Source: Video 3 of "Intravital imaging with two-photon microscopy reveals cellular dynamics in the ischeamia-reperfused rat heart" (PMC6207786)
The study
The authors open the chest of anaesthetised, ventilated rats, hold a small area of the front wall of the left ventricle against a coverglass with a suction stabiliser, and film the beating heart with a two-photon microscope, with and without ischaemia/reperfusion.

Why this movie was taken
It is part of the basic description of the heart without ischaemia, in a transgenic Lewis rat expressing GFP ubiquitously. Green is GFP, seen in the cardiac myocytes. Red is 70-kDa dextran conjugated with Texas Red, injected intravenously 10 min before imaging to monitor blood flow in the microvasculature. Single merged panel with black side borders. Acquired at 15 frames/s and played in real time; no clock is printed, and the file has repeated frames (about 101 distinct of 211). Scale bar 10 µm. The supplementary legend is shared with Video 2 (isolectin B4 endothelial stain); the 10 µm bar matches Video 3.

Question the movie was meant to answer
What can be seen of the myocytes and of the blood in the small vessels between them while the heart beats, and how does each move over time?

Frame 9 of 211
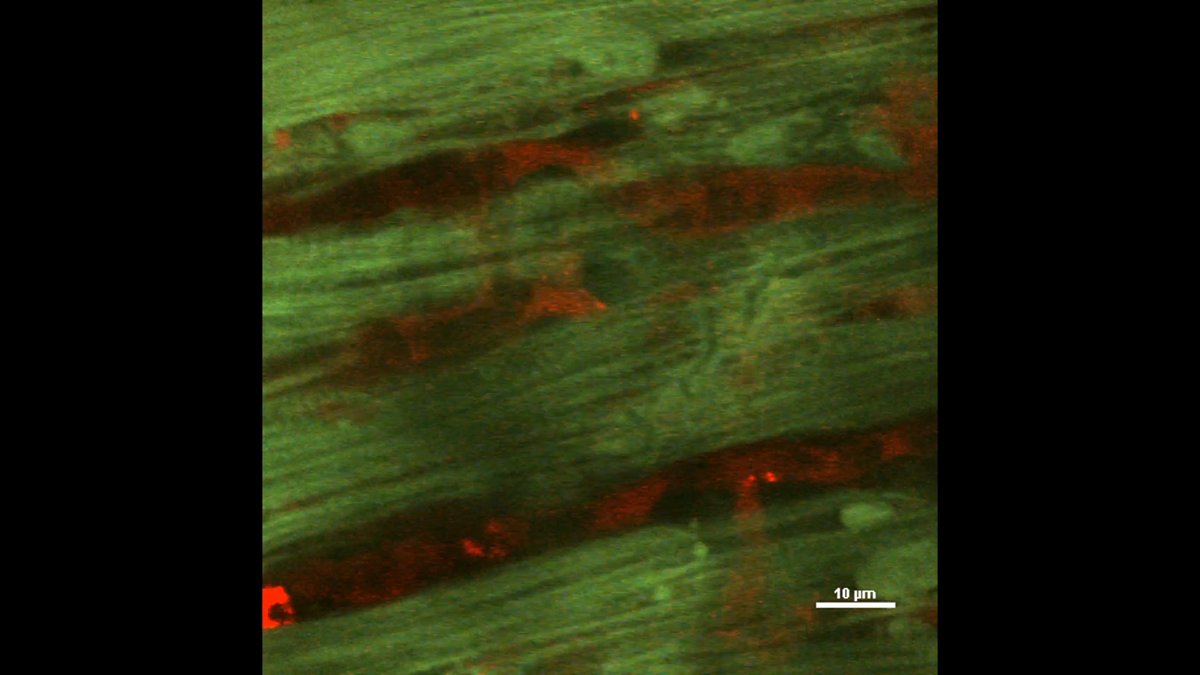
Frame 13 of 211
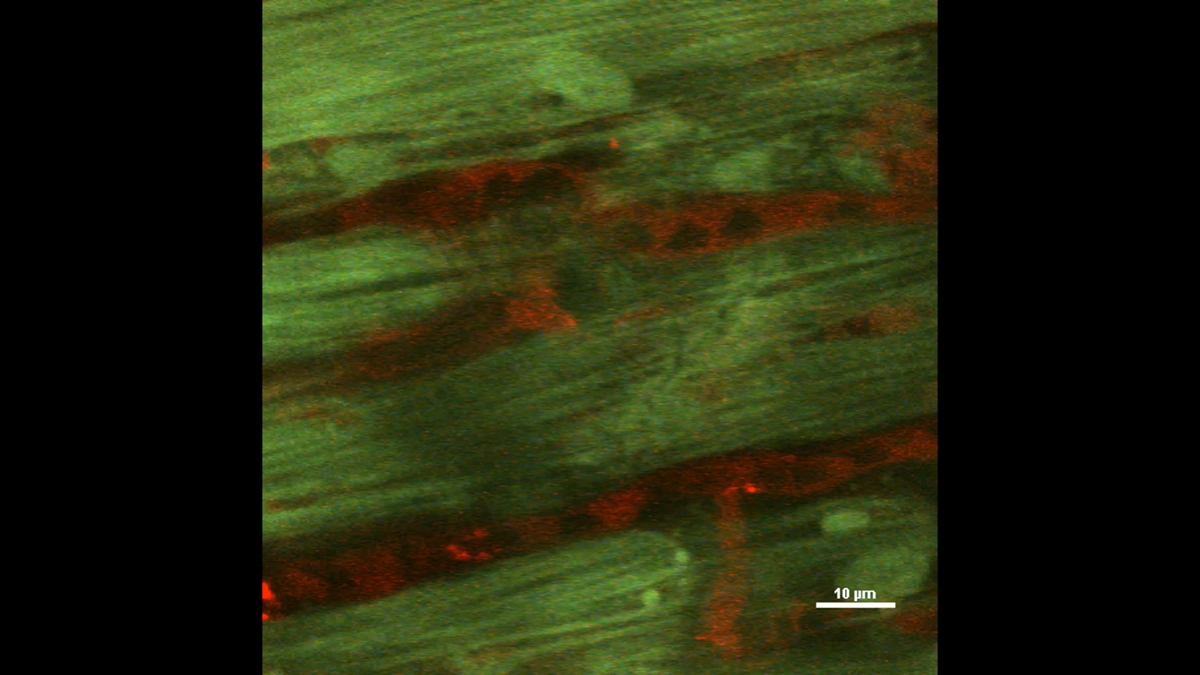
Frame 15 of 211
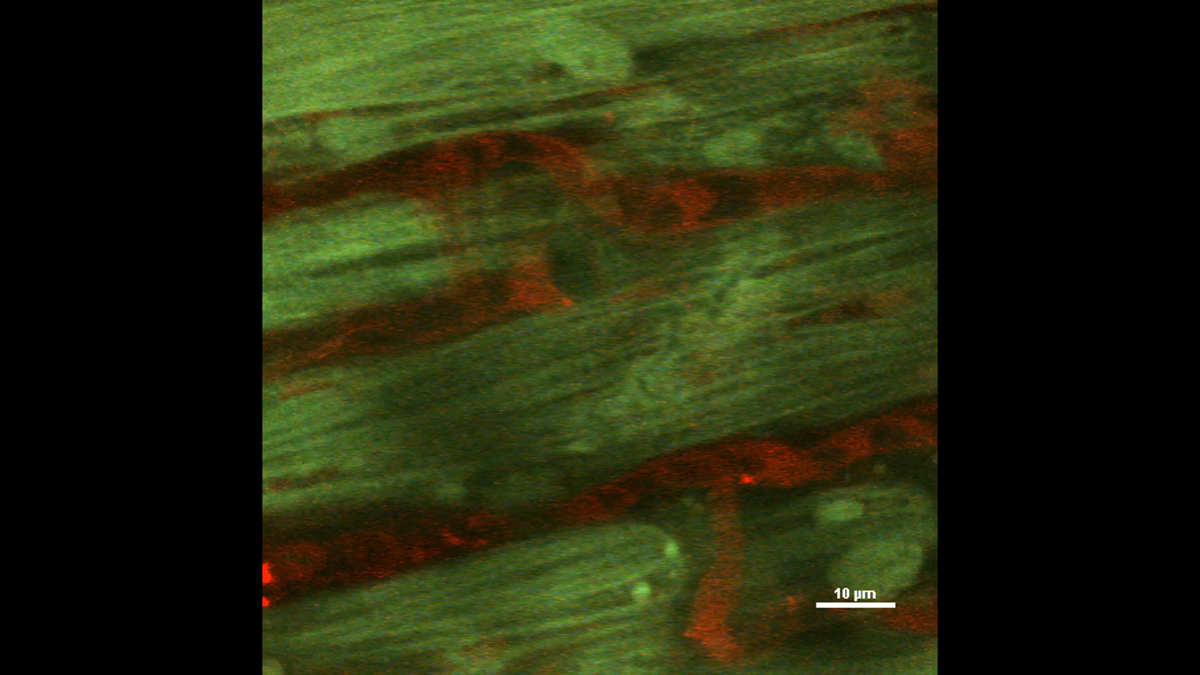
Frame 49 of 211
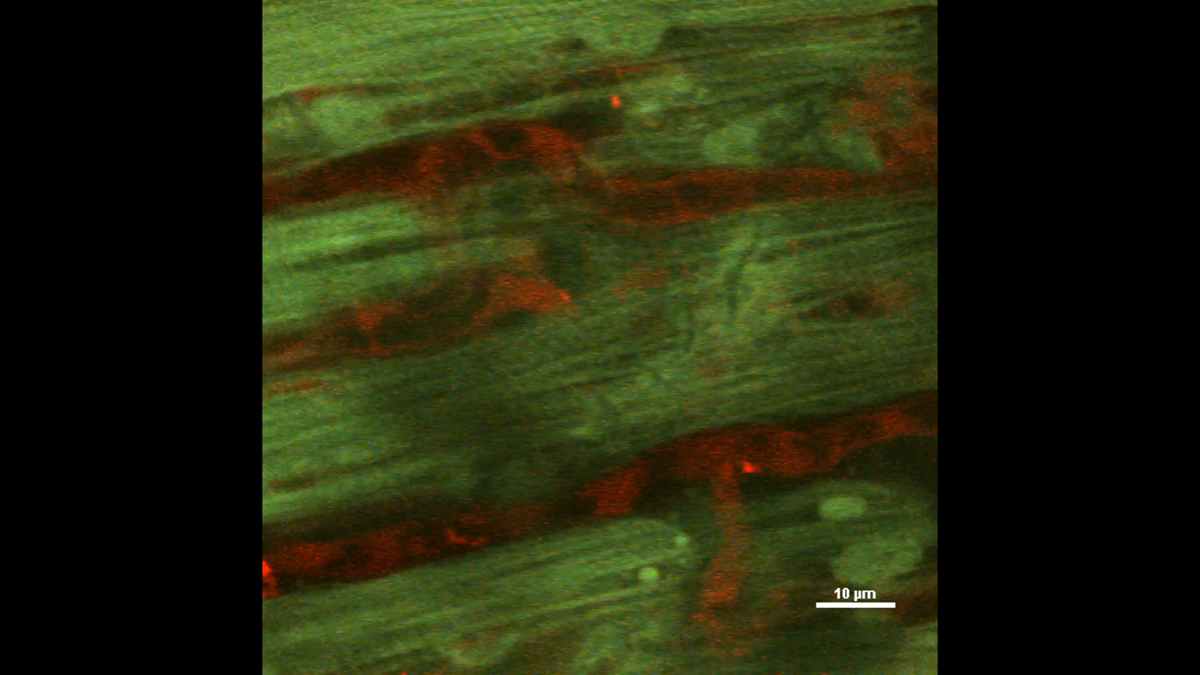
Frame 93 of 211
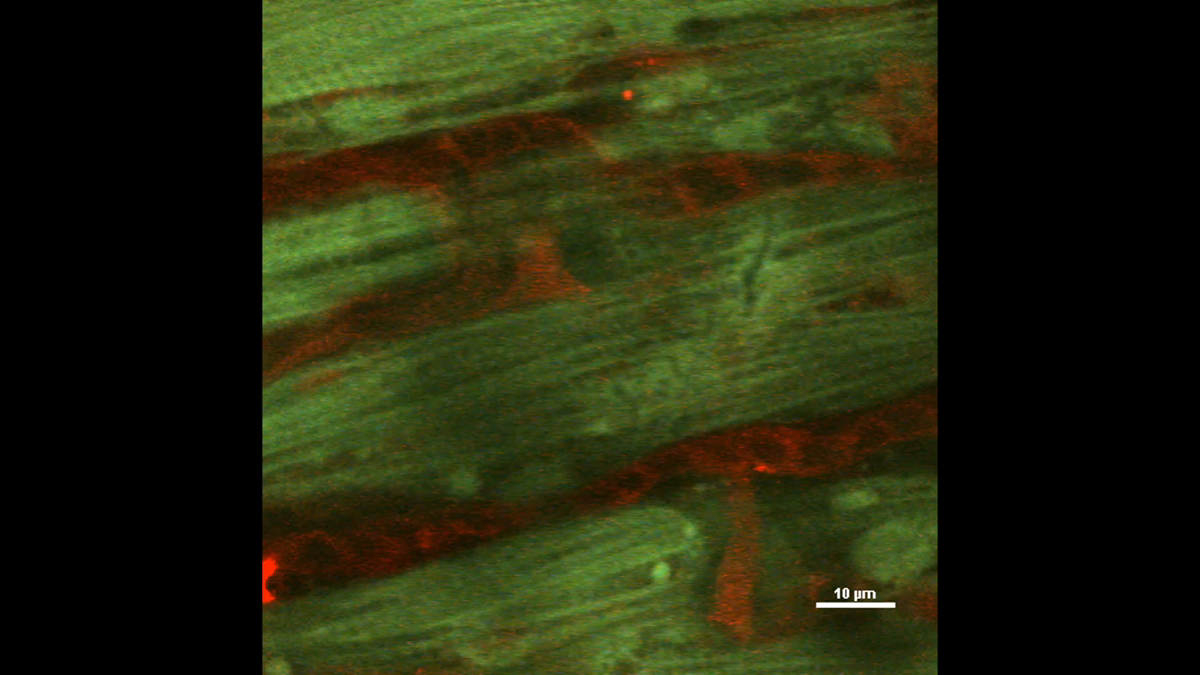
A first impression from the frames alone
Arrested dextran-bright body whose dark core lacks the GFP expected of a nucleus in this tissue. Seen: a body about 7 by 5.5 µm, far brighter than plasma, returns in every later cycle with the same notch (frames 9, 24, 72, 84, 154, 162, 210) and keeps to the tissue while plasma beside it rearranges. The notes offered a leukocyte, phagocyte or aggregate. One further clue: ovoid nuclei-like bodies elsewhere are GFP-bright, but the notch is dark in both channels. In a ubiquitous-GFP animal that makes a host cell with its own nucleus somewhat less likely. It favours, as a guess, a dextran or platelet aggregate around a GFP-poor erythrocyte, or a body with an empty cleft. Caveats: GFP in blood cells of this strain may be weak, and red saturation may hide GFP elsewhere in the body. An arrested body in supposedly non-ischaemic heart could reflect the stabiliser, the surgery or the tracer itself.

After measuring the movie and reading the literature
Fixed tracer-bright body beside a heart capillary
One small, intensely tracer-bright, notched body stays roughly in place beside a capillary of the beating rat heart; its lack of visible green does not tell whether it is a cell, and bright bodies that also stay put in another of the paper's movies make a tracer-loaded cell a likely but untested explanation.

What this body is cannot be tested here: there is no marker, z-stack, unclipped channel or image before tracer. What can be said is narrower.

A capillary in the uninjured beating rat heart carries, at the left edge of the image, an intensely tracer-bright body with a small bite. It is real. A saturated patch is present in 86 of 101 distinct images and wholly in view in 26; it measures about 5.2 by 4.9 µm. The paper's own split red channel in Fig. 2a shows it. It disappears in some phases because the beat carries it out of view.

It stays with the tissue as well as can be measured. Residual motion against tissue is 0.7-1.9 µm, no worse than one tissue patch against another along the horizontal axis (1.7-2.3 µm). Slip below about 2 µm would be missed, and a clot stuck to the wall would behave the same.

The first reader took the missing green in the notch as a sign against a nucleated host cell. Notch green does equal lumen green in 26 of 26 images and is under half of myocyte green in 26 of 26. But the body's own green is a constant produced by display clipping, and the notch need not be a nucleus. In red the notch is dark only beside the body: it exceeds the lumen in 20 of 26. The clue therefore does not discriminate.

Video 8 used the same tracer. Before ischaemia, one frame holds 13 bright bodies; 12 lie outside the large venule, and 10 of 13 are found again at the same tissue position in at least 9 of 12 aligned frames, against 0.3 of 12 by chance. Such stationary bright bodies are thus not peculiar to this capillary. The match in shape is weak: one of 13 is a ring by eye, about two are slotted, their dark parts remain red, and the automatic hole finder failed to detect even the visible ring. Small vessel lumens there are not resolved.

The best-supported reading, inferred, is a vessel-associated cell that took up dextran (about 50%), as perivascular macrophages do in mouse skin, where 2 MDa dextran and markers were used (PMC4961461). A stuck aggregate (22%), an arrested leukocyte (15%) and pooled or leaked tracer (8%) remain open. Leukocytes are visibly green after reperfusion, but clipping would hide green here.

The paper shows the body without marking or discussing it. What is left as new is small: one unexplained stationary bright body in an uninjured heart. Unclipped channels, a z-stack with CD68 and a pre-injection image would decide.

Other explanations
Intraluminal dextran, platelet or red-cell aggregate stuck to the wall (the first reader's guess): about 22%. For: it sits against the lumen edge; very bright; staying with tissue is equally expected of a stuck clot. Against: similar stationary bodies away from the large venule in Video 8 (12 of 13), though their own small vessels are unresolved. Arrested leukocyte: about 15%. For: size. Against: leukocytes after reperfusion are seen as green (Supplementary Fig. 2; Video 10), but clipping would hide green here. Tracer pooled in a wall pocket or leaked: about 8%. Autofluorescent or pre-existing body: about 5%; unstained Supplementary Fig. 1b and Video 1 show no such spots, at a different scale and field. Artefact as the origin of the body: excluded in practice; it recurs in 86 of 101 images and is in the red panels of Fig. 2a. Clipping does produce its flat green.

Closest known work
Nearest opened: PMC4961461 (passages): sessile perivascular skin macrophages of mice capture i.v. 2 MDa dextran and become visible within hours, confirmed by CD64/CD68. Same: stationary, vessel-associated, tracer-bright. Differs: skin, mouse, larger dextran, hours, markers. PMC7010807 (opened, passages): review of beating-heart imaging; resident macrophages lie near myocytes and endothelium, 70 kDa Texas Red dextran used as a vessel label; no dextran-loaded cells in the passages read. PMC5423774, PMC6803816 (not opened, search abstracts only): scavenging perivascular cells in zebrafish brain; injured mouse heart microvessels. Left as new: only that such a bright stationary body is visible in uninjured beating rat heart about 10 min after 70 kDa dextran; its nature is unknown. Five searches of titles and abstracts found no match.

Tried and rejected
GFP inside the body: clipped. Automatic notch mask: too small, contaminated by the rim; replaced by a fixed window. Video 4 as a stabilised copy: body cropped out. Fine slip test: control tissue-tissue error is as large as the body's. My first claim that Video 8 bodies commonly have cores dark in both channels: withdrawn (1 of 13 by eye). First ring count failed through a coding error in the hole mask; the repeat missed the visible ring. Inside or outside the lumen from red variance: only suggestive.

